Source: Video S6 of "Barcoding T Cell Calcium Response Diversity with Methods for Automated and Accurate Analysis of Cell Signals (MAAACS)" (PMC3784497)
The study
The authors load T cells with a visible calcium dye, film them by confocal microscopy and build software (MAAACS) that detects each cell, tracks it and measures its calcium signal over time.

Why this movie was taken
It illustrates one processing step. An opening title card reads "Single molecule image", 3A9 T cells upon COS-7 I-Ak HEL stimulation. 3A9 is a mouse CD4+ T cell hybridoma; the COS-7 cells are antigen-presenting cells carrying I-Ak with HEL peptide and are not drawn. The dye is BD PBX (brighter when calcium rises). These are not raw images: after median filtering and detection with a disk mask, each detected cell is replaced by a synthetic Gaussian peak at its centroid, with intensity equal to the integrated cell signal. The view is a tilted 3D plot of a cropped zone of Video S5; the exact colour scale is not given. Recordings were generally one image per 7 s, 300 images; no clock or scale bar is seen in the frames supplied.

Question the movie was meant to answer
When cells are converted to peaks, how do the position and signal of each one behave over time?

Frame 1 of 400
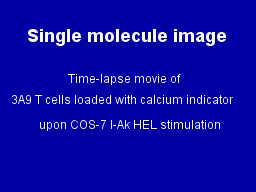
The system is a CD4+ T cell hybridoma, 3A9, searching the surface of antigen-presenting COS-7 cells for its antigen, HEL peptide held in the MHC class II molecule I-Ak. From other work, T cell receptor binding to this complex activates Lck and ZAP-70, then PLCγ1 through the LAT scaffold. PLCγ1 makes IP3, which releases calcium from the endoplasmic reticulum. STIM1 senses the emptied store and opens Orai1 channels in the plasma membrane, so calcium entry sustains the rise and can drive NFAT into the nucleus. In many T cells, the rise also acts as a stop signal that holds the cell against its partner.

The experiment asks when each cell's calcium rises, whether it stays high, falls or oscillates, and whether the cell moves meanwhile. Each peak will stand for one whole T cell, despite the "single molecule" title: its position gives the centroid, and its height the integrated BD PBX signal, which also depends on dye load and detected cell area. Peak shape carries no cell morphology, and contacts with COS-7 cells must be inferred.

The frame is only the title card, naming the cells and stimulus, so no T cell's resting or activated state can be judged yet.

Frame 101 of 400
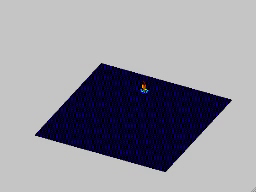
A single 3A9 T cell has enough BD PBX signal to be detected in this cropped zone, shown by one small, isolated peak. The rest of the plane is flat, and its fine speckle is plotting texture rather than dim cells. Either few T cells have reached this patch of the COS-7 layer, or others are present but too dim to pass detection. If T cells were added at the start of filming, as is common in such assays, the first explanation would fit cells still settling into the focal plane.

The peak does not by itself show that this cell has met HEL–I-Ak. A resting, dye-loaded cell also fluoresces, and without an earlier baseline or a known scale its height cannot separate basal calcium from a response. A sharp rise at a steady position would favour receptor-triggered store release and Orai1 entry; a low, wandering peak would suggest a cell still searching.

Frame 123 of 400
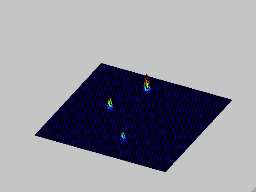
Two more 3A9 T cells have become detectable, about 15 s apart, while the first cell remains near the place where it was first seen. Both newcomers appear inside the zone rather than crossing in from its edge. The second is faint at first, doubles its peak one frame step later and then holds that height; in the raw recording of this zone it turns from a dot into a whole cell outline in that step. A cell sinking into the focal plane explains this better than a calcium rise lifting it above detection, and the other newcomer probably settled too. So the staggered onsets need not mean that each cell has met HEL–I-Ak.

None yet shows a convincing receptor-triggered rise. The first cell drifts only slightly, and its peak is nearly steady until the last step, when it rises by about 40%; this may be fluctuation or the start of a response. The earlier newcomer is the weaker one, but it keeps the same height throughout, so its darker shading is no sign of falling calcium. The limited displacement, well under a cell diameter, is compatible with adhesion or slow scanning, without proving a calcium stop signal.

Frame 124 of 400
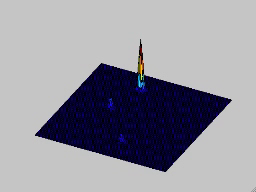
One T cell, already the brightest, shows the first convincing candidate for a receptor-triggered calcium response: its integrated BD PBX signal roughly triples in a single frame step. If that step is one recorded image, about 7 s, the jump is fast enough for IP3-driven store release with Orai1 entry starting to add to it, probably after engagement of HEL–I-Ak. The other two cells barely change in peak height or position. Their shading darkens because it rescales to the brightest cell, so their calcium has not fallen, and the response belongs to one cell rather than the whole field.

The responding cell's centroid also shifts by about one peak width, so no stop is visible yet. The shift could be crawling, or spreading onto a COS-7 cell, which would also enlarge the detected area and inflate the signal. Entry into focus or replacement by a neighbouring cell remains possible; a sustained signal at a steady position would strengthen the calcium reading.

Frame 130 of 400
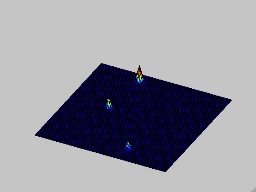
The responding T cell's signal proves transient: it holds near maximum for about one more frame step, then falls stepwise to about a third, close to its pre-jump level, in roughly 35 s. SERCA and PMCA pumps could clear calcium at that rate once IP3-driven release wanes and Orai1 entry fails to hold a plateau. This could be a brief receptor engagement or the first spike of an oscillation. The integrated signal is not falling through calcium alone, however. In the raw recording of this zone the same cell dims and its outline also shrinks by about a third and becomes lobed, as if it were rounding up, pulling off its partner or being damaged. Replacement by a neighbour is therefore unlikely, but part of the decline reflects a smaller detected cell.

This cell shifts during the peak, then barely moves as its signal decays, so a delayed stop is possible but unproven.

The other two cells keep similar peak heights; their shading brightens only because the scale readjusts. One stays nearly in place, while the other drifts by about a peak width, probably crawling without a calcium response.

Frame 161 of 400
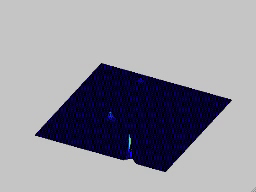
A T cell at the boundary of the cropped zone now gives the strongest signal of this interval, three to four times that of the drifting cell that left there earlier. It is probably that same cell, newly triggered by HEL–I-Ak and flooding with calcium from its stores and through Orai1: in the raw recording the dim cell waits just beyond the crop and brightens there within two frame steps. A small second body beside it joins the detected outline, which helps pull the centroid into view. The crop cuts the peak, so its height cannot be compared with the earlier jump.

The first responder's signal falls to well below its starting level, almost to nothing for more than a minute, recovers to a smaller maximum, then drops by about half, all within a small area. Calcium clearance alone should not take a dye-loaded cell so far below rest. The raw recording shows its ragged outline shrinking to a faint remnant before a round cell of roughly half the area appears at the same spot. The cell may have rounded up, left focus or lost dye, and the later cell may be a new one, so the recovery is not secure evidence of a second spike.

The third cell keeps a similar peak height but wanders back and forth. Its one larger jump comes as the cell elongates and changes shape, so much of it is a moving centroid rather than a run. It looks darker now only because of rescaling.

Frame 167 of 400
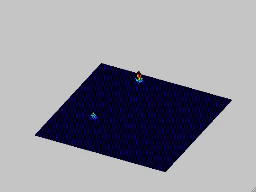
The T cell that stayed within a small area, at the first responder's place, fires another calcium rise. Its BD PBX peak is low at first, then climbs to roughly two to three times that height over about three frame steps, around 20 s, and holds for one more. The climb begins while the boundary cell is still bright, so rescaling cannot explain it. In the raw recording it is a compact round cell that brightens. The rise could reflect renewed receptor signalling driving IP3-mediated release, with Orai1 entry adding to it, though whether this is the cell that first responded remains uncertain.

The third cell instead travels steadily in one direction for one to two peak widths, about half a cell diameter, with little change in peak height, consistent with crawling in search of antigen. This contrast fits a calcium stop signal but cannot prove one.

The boundary cell stays strong for several steps, then fades and disappears from the plot. The raw recording shows that it has not crawled away: it dims in place at the crop edge, back to about its pre-spike level within three steps. Its response was therefore a real transient of roughly 45 s, probably store release cleared by pumps without a lasting Orai1 plateau.

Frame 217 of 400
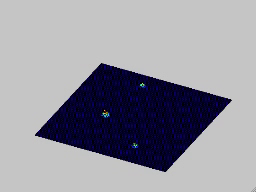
The far-border T cell spikes repeatedly: its BD PBX peak stays tall, dips and recovers, drops sharply, rebounds to its highest level of this interval, rises briefly once more and then sinks to a low level. The maxima lie roughly one to two minutes apart. It remains within about a peak width, drifting slightly, so repeated store release and Orai1 entry, cleared each time by pumps, is now the better reading. In other T cells paired with antigen-presenting cells, calcium oscillates more often than in lone cells [PMC7084896]. The third cell stays nearly level while this one rebounds, which argues against a shared focus or illumination change.

The third cell reverses course and relocates by two to three peak widths, over half a cell diameter, then holds position. It stays visible throughout the move in the raw recording, so it has not been replaced. Its signal rises by only about half, mostly because its detected outline enlarges as it stretches and spreads, and then partly declines. This may be arrest on a COS-7 cell, but it is weak evidence of a calcium response.

A further T cell hovers at the detection limit, vanishes and returns as a clear peak, through either settling into focus or rising calcium.

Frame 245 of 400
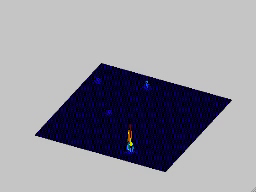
Two T cells now show strong calcium rises at different times, which points to each cell being triggered at its own contact. The cell near the far border is the repeat spiker followed earlier, since its track is unbroken. It roughly triples its BD PBX peak, stays high, then settles at about half to two-thirds of that maximum with little displacement. This slow relaxation fits store release followed by partial Orai1-supported entry.

The T cell near the opposite border, which had hovered near the detection limit, first makes a modest rise that roughly doubles its peak and fades. It then jumps to the tallest peak of the interval, falls back, and returns to a similar height, all within one or two peak widths. The maxima lie about a minute apart, plausible for oscillating IP3-driven release and reuptake. In the raw recording it is a single cell whose brightness about triples in the last jump while its outline barely grows, so flickering focus or merging with a neighbour is unlikely.

The cell between them stays nearly in place as its signal drops by a third to a half, so its weaker response was probably transient. A fourth, dim T cell appears near another border. It shows up whole between one frame and the next, with nothing at that border before, so it has probably settled into focus rather than crawled in.

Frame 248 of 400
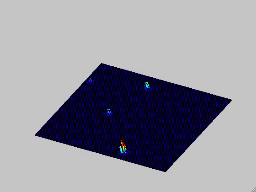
The T cell with the tallest peak is coming down from its second calcium maximum: its integrated BD PBX signal falls at every frame step, to just over half. If each step is 7 s, that takes about 20 s, a rate plausible for SERCA and PMCA pumps clearing calcium as IP3-driven release wanes. The steady, graded fall makes flickering detection or brief merging with a neighbour less likely here, though drift out of focus or a shrinking detected area could contribute.

The same cell's centroid moves about one peak width in a consistent direction as the signal falls. Falling calcium may be loosening a stop signal and letting the cell crawl, but retraction of one side would also shift the centroid.

The far-border and middle cells stay nearly in place with little change in peak height; their shading brightens because the scale follows the declining cell. The dim fourth cell moves toward the nearest border without a calcium rise, probably still searching.

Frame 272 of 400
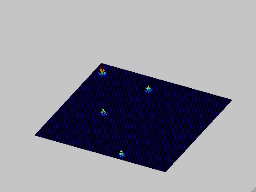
The T cell near the close border fires again, making oscillation the stronger reading for it. Its BD PBX peak falls to a low level, stays there, climbs to about two-thirds of its previous maximum, then halves and returns to low. This maximum follows the last by nearly two minutes, time enough for SERCA to refill stores partly before IP3 receptors release calcium again, with Orai1 probably helping. The cell remains within one or two peak widths even between spikes, which weakens my earlier suggestion that falling calcium was freeing it to crawl.

The dim fourth cell's centroid shifts along the border to the corner, but it loses a bright pole as this happens, so part of the shift is a change of shape or focus rather than crawling. Its peak there roughly doubles at the end. The raw recording shows why: a second dim cell has appeared against it, both brighten modestly, and the touching pair is detected as one object. The rise is therefore mainly two cells counted together, with at most a weak calcium response in each.

The far-border cell declines slightly in place, and the middle cell drifts about a peak width without a clear rise. Their large shading changes mostly follow rescaling as the oscillating cell rises and falls.

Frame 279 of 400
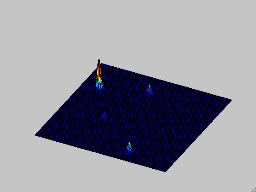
A T cell near the corner now gives an abrupt, strong calcium response. In the raw recording the corner signal is a touching pair of cells, and the responder is the member farther from the corner. The detected centroid travels about two peak widths along the border mainly because the corner cell fades and its partner comes to dominate the pair; the partner itself creeps only a small fraction of a cell diameter. The modest BD PBX signal falls, begins to recover, and in the final frame step jumps about fourfold with little further displacement. The responding cell brightens while its outline hardly changes, which fits IP3-driven store release, with Orai1 entry probably following, after enough HEL–I-Ak is engaged. It was already present and nearly still beforehand, so neither a newly settled cell nor a run that slowed before the rise explains it. Sudden refocusing is unlikely because the outline is steady.

The oscillating cell near the close border drifts about a peak width, then its peak rises modestly, perhaps starting another spike. The far-border and middle cells change little in height; their darker shading reflects rescaling to the new responder, so this jump is confined to one cell.

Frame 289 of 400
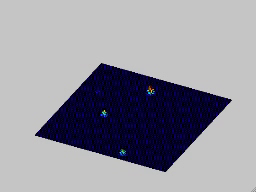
The corner responder's calcium rise proves brief: its integrated BD PBX peak loses about a third at once, is below half after roughly 30 s, then drops sharply and is almost undetectable by the end, as the cell shifts inward by about a peak width. Pumps could clear calcium this fast once IP3-driven release wanes, but the final signal lies far below the cell's own pre-spike level. In the raw recording its round outline is still there, only very faint, so the cell has probably lost dye or moved partly out of focus as well; its former partner has faded too.

As this cell begins to fall, the far-border and close-border cells both roughly double their peaks, then decline. The close-border rise completes the spike suspected earlier, and the far-border cell fires a new transient with little displacement, its signal relaxing more slowly. Their near-coincidence weakens my emphasis on separate triggering; it may be chance, and the opposite change in the corner cell and steady height of the middle cell argue against a field-wide artefact.

The close-border cell shifts about a peak width toward the border late in its decline, which may be renewed crawling. The middle cell merely looks brighter through rescaling.

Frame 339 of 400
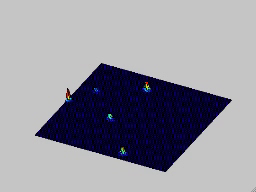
At least two T cells keep firing separate calcium spikes, so oscillation is now the better reading for the far-border cell. Its BD PBX peak more than doubles, returns to near its earlier level in about a minute, later dips and recovers. It only drifts slowly along the border, as expected for a held cell that repeatedly refills and releases its stores.

The corner responder's signal vanishes and returns about a peak width away. The raw recording shows a faint round cell at the same place throughout, in which a bright pole reappears and grows, so it is probably the same cell regaining signal. It then climbs over about three and a half minutes, mostly late, to become the tallest peak, and soon drops back, probably a second, weaker response.

A strongly signalling cell then appears at the adjacent border, cut by the crop. It is a separate cell, because the corner responder is still present beside it. In the raw recording it emerges from a bright cluster just outside, so it has probably moved in already activated.

The middle cell reverses course and crawls steadily inward without a clear rise, consistent with searching. The close-border cell fluctuates in place, with no clear new spike.

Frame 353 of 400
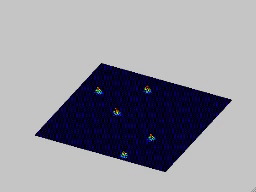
The T cells settle into a quieter phase: five are spread over the zone with similarly modest BD PBX peaks and no strong spike among them. Their darker tips follow rescaling once the bright border cell is lost. The far-border cell's signal relaxes by perhaps a quarter while it stays in place, and the close-border cell also falls modestly as it shifts slightly toward its border. Both are probably between spikes, with pumps holding calcium down while stores refill.

The border cell's peak collapses within a few steps and disappears at the crop edge. In the raw recording it stays bright right at that edge, so its centroid has only slipped across the boundary and its calcium has not fallen.

The dim cell near that border recovers modestly and drifts inward.

The middle cell keeps crawling inward with steady signal, still consistent with searching. A new cell appears well inside the zone, whole and at full signal from one frame to the next, then moves about a peak width and slows. It has probably settled into focus rather than risen above detection through calcium.

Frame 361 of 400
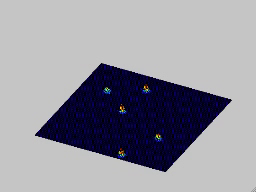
The T cells remain in a quiet, searching phase, with three crawling and two held almost in place, and none fires a strong calcium spike. The dim cell that drifted in from the border and the two cells inside the zone each advance steadily by roughly a peak width, over about 40 s if each step is 7 s. The two border cells barely shift, and in a different direction, so this is migration rather than stage drift, probably actin-driven scanning of COS-7 surfaces.

The close-border cell's BD PBX peak rises modestly, perhaps by half, while it stays put. IP3-driven release may be restarting from refilled stores, but a larger detected area could do the same. One interior cell gains similar height while still moving, so a weak rise need not stop a cell. The dim cell fades slightly as it crawls.

The far-border cell's peak flickers up and down without a clear trend, so no new spike can be claimed for it.

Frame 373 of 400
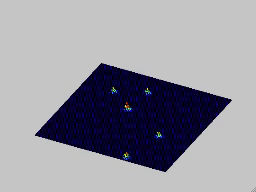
The five resident T cells stay in the quiet phase, but a sixth, more strongly signalling cell flashes into view at the far border for a single frame, briefly the tallest peak. In the raw recording it is a small bright cell that arrives at the crop edge and then lies just outside it, so its disappearance is a crossing of the boundary rather than a one-frame calcium spike. Whether it arrived already activated or was simply heavily loaded with dye cannot be told.

The close-border cell's possible new spike does not develop. Its BD PBX peak falls by about a fifth, then changes little as the cell creeps along the border. My suggestion of restarting IP3-driven release now looks doubtful; a small fluctuation, or crawling that altered the detected area, fits better.

The far-border resident rises marginally, then sinks by roughly a third, mostly late, with only slight displacement. Pumps probably outpace calcium release and Orai1 entry while the cell remains held, though a small focus change could look alike.

The dim cell and its neighbouring interior cell advance slightly, the latter keeping its height and so becoming the tallest without a new response. The other interior cell nearly stops as its signal fades slightly. A pause without a calcium rise suggests that stopping here need not follow receptor triggering; adhesion or a turn could cause it.

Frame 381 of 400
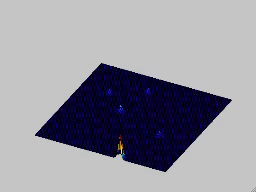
The quiet phase ends as the close-border T cell fires a new strong calcium response, while the other four stay near their earlier levels. Its BD PBX peak first edges up, then more than doubles within about two frame steps, roughly 15 s, and is still climbing in the last one, to at least three times its starting height. That speed fits IP3-driven release from refilled stores, with Orai1 entry probably joining. In the raw recording it is one round cell, with no neighbour to merge with: its brightness rises about fourfold while its outline grows by only about a tenth. This is the cleanest sign so far that a spike reports calcium rather than area. The long gap since its last clear spike makes its oscillation look irregular rather than clock-like.

The cell stays in place before and during the rise; the small shift of its peak arises because the crop cuts it. Its calcium therefore had no movement to arrest.

The dim cell and its taller interior neighbour drift a little in the same direction, while the far-border and other interior cells stay put. Their darkening is rescaling, so the response is again local to one cell.

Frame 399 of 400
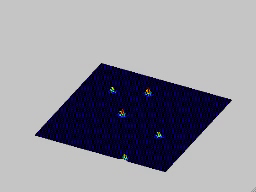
The close-border T cell's calcium response proves to be a very brief spike: its BD PBX peak collapses to about a third within three frame steps, about 20 s, and then only fluctuates near its resting level. Pumps could clear calcium this quickly once IP3-driven release stops without a sustained Orai1 plateau. In the raw recording the same round cell simply dims in place with its outline almost unchanged, which rules out a merger with a neighbour. The other cells brighten together only because the scale readjusts.

The cell nearest the far border, the earlier repeat spiker, sinks to about half, stays low, then at least doubles in the final frame steps while nearly stationary. This may be renewed store release, but its outline enlarges at the same time, so refocusing remains possible, and its outcome is not seen.

The tall interior cell shifts, reverses and moves on at similar height, still consistent with searching. Thus the sequence closes with neighbouring cells out of phase: brief, irregular responses and no sustained plateau.

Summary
3A9 T cells scan COS-7 cells for HEL on I-Ak. From other work, receptor binding drives IP3-mediated store release, STIM1 opens Orai1, and pumps then clear the calcium. The movie shows only BD PBX signal and centroid for each detected cell; the raw recording of the same zone, which carries a clock, helps identify them.

The title fills 100 frames and each later frame is 7 s. One detected cell at frame 101 (time zero) is joined by two more by 123 (about 2.5 min). One cell's signal nearly triples at 124 and falls to about a third by 130. At 161 (7 min) a cell at the crop edge gives a strong transient, fading there by 167. From about 168 to 289 (8–22 min), cells near opposite borders spike repeatedly and largely out of step, and a cell near the corner spikes briefly at 279. Modest peaks mark a quiet phase around 353–373 (29–32 min), broken only by a bright cell touching the border at 364. The close-border cell spikes at 381 and has fallen by 384, about 20 s later.

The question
The movie answers this partly. As peaks, the cells change position gradually while their signals vary individually: some stay within one or two peak widths, less than a cell diameter, and rise and fall repeatedly (frames 168–289), while others travel with little signal change (167, 339–361). Frame 124 shows one cell rising while its neighbours barely change; 248 and 381 again show one dominant peak. Responses are mostly transient, lasting about 20 s to a minute.

Absolute calcium and cell shape cannot be read: integrated signal mixes calcium with dye load, area and focus, and shading rescales to the brightest cell. Touching cells can fuse into one peak, so it grows or moves when neither cell does (272–279). Crop losses do not report calcium: one border cell stayed bright beyond the edge (353), whereas another really dimmed (167). Antigen contact is never seen.

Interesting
1. Irregular spikes mostly lack a sustained plateau (168–217, 245–289, 381–399). Receptor signalling may be intermittent, or Orai1 entry too weak to outlast pumping. In other T cells, calcium oscillates more often when paired with antigen-presenting cells [PMC7084896], and store release and Orai1 entry can both drive it [PMC10641176]. I am fairly confident that the cleanest spikes (245, 381) are calcium, since outlines barely change. Test with a ratiometric sensor in focal stacks, Orai1 block and COS-7 cells lacking HEL.

2. Calcium and movement look loosely coupled. The close-border cell stays local both between and during spikes (272, 381), while an interior cell pauses without a rise (373). In other T cells, calcium rises precede pauses in confined spaces, but such signals are rare on open adhesive surfaces [PMC5747518]. Adhesion may hold cells independently of calcium. Confidence is low to moderate, with few cells. Test by buffering calcium with BAPTA or blocking LFA-1 while tracking whole-cell outlines.

3. Two strong responders, first seen at 124 and 279, then fall far below their own resting signal, whereas the close-border cell returns to near its resting signal after 381. Pumps alone should not do this. The cells may lose dye, round up and leave focus, or be damaged. Confidence is moderate for the loss and low for its cause. Test with a second, calcium-insensitive dye, a death marker and focal stacks.

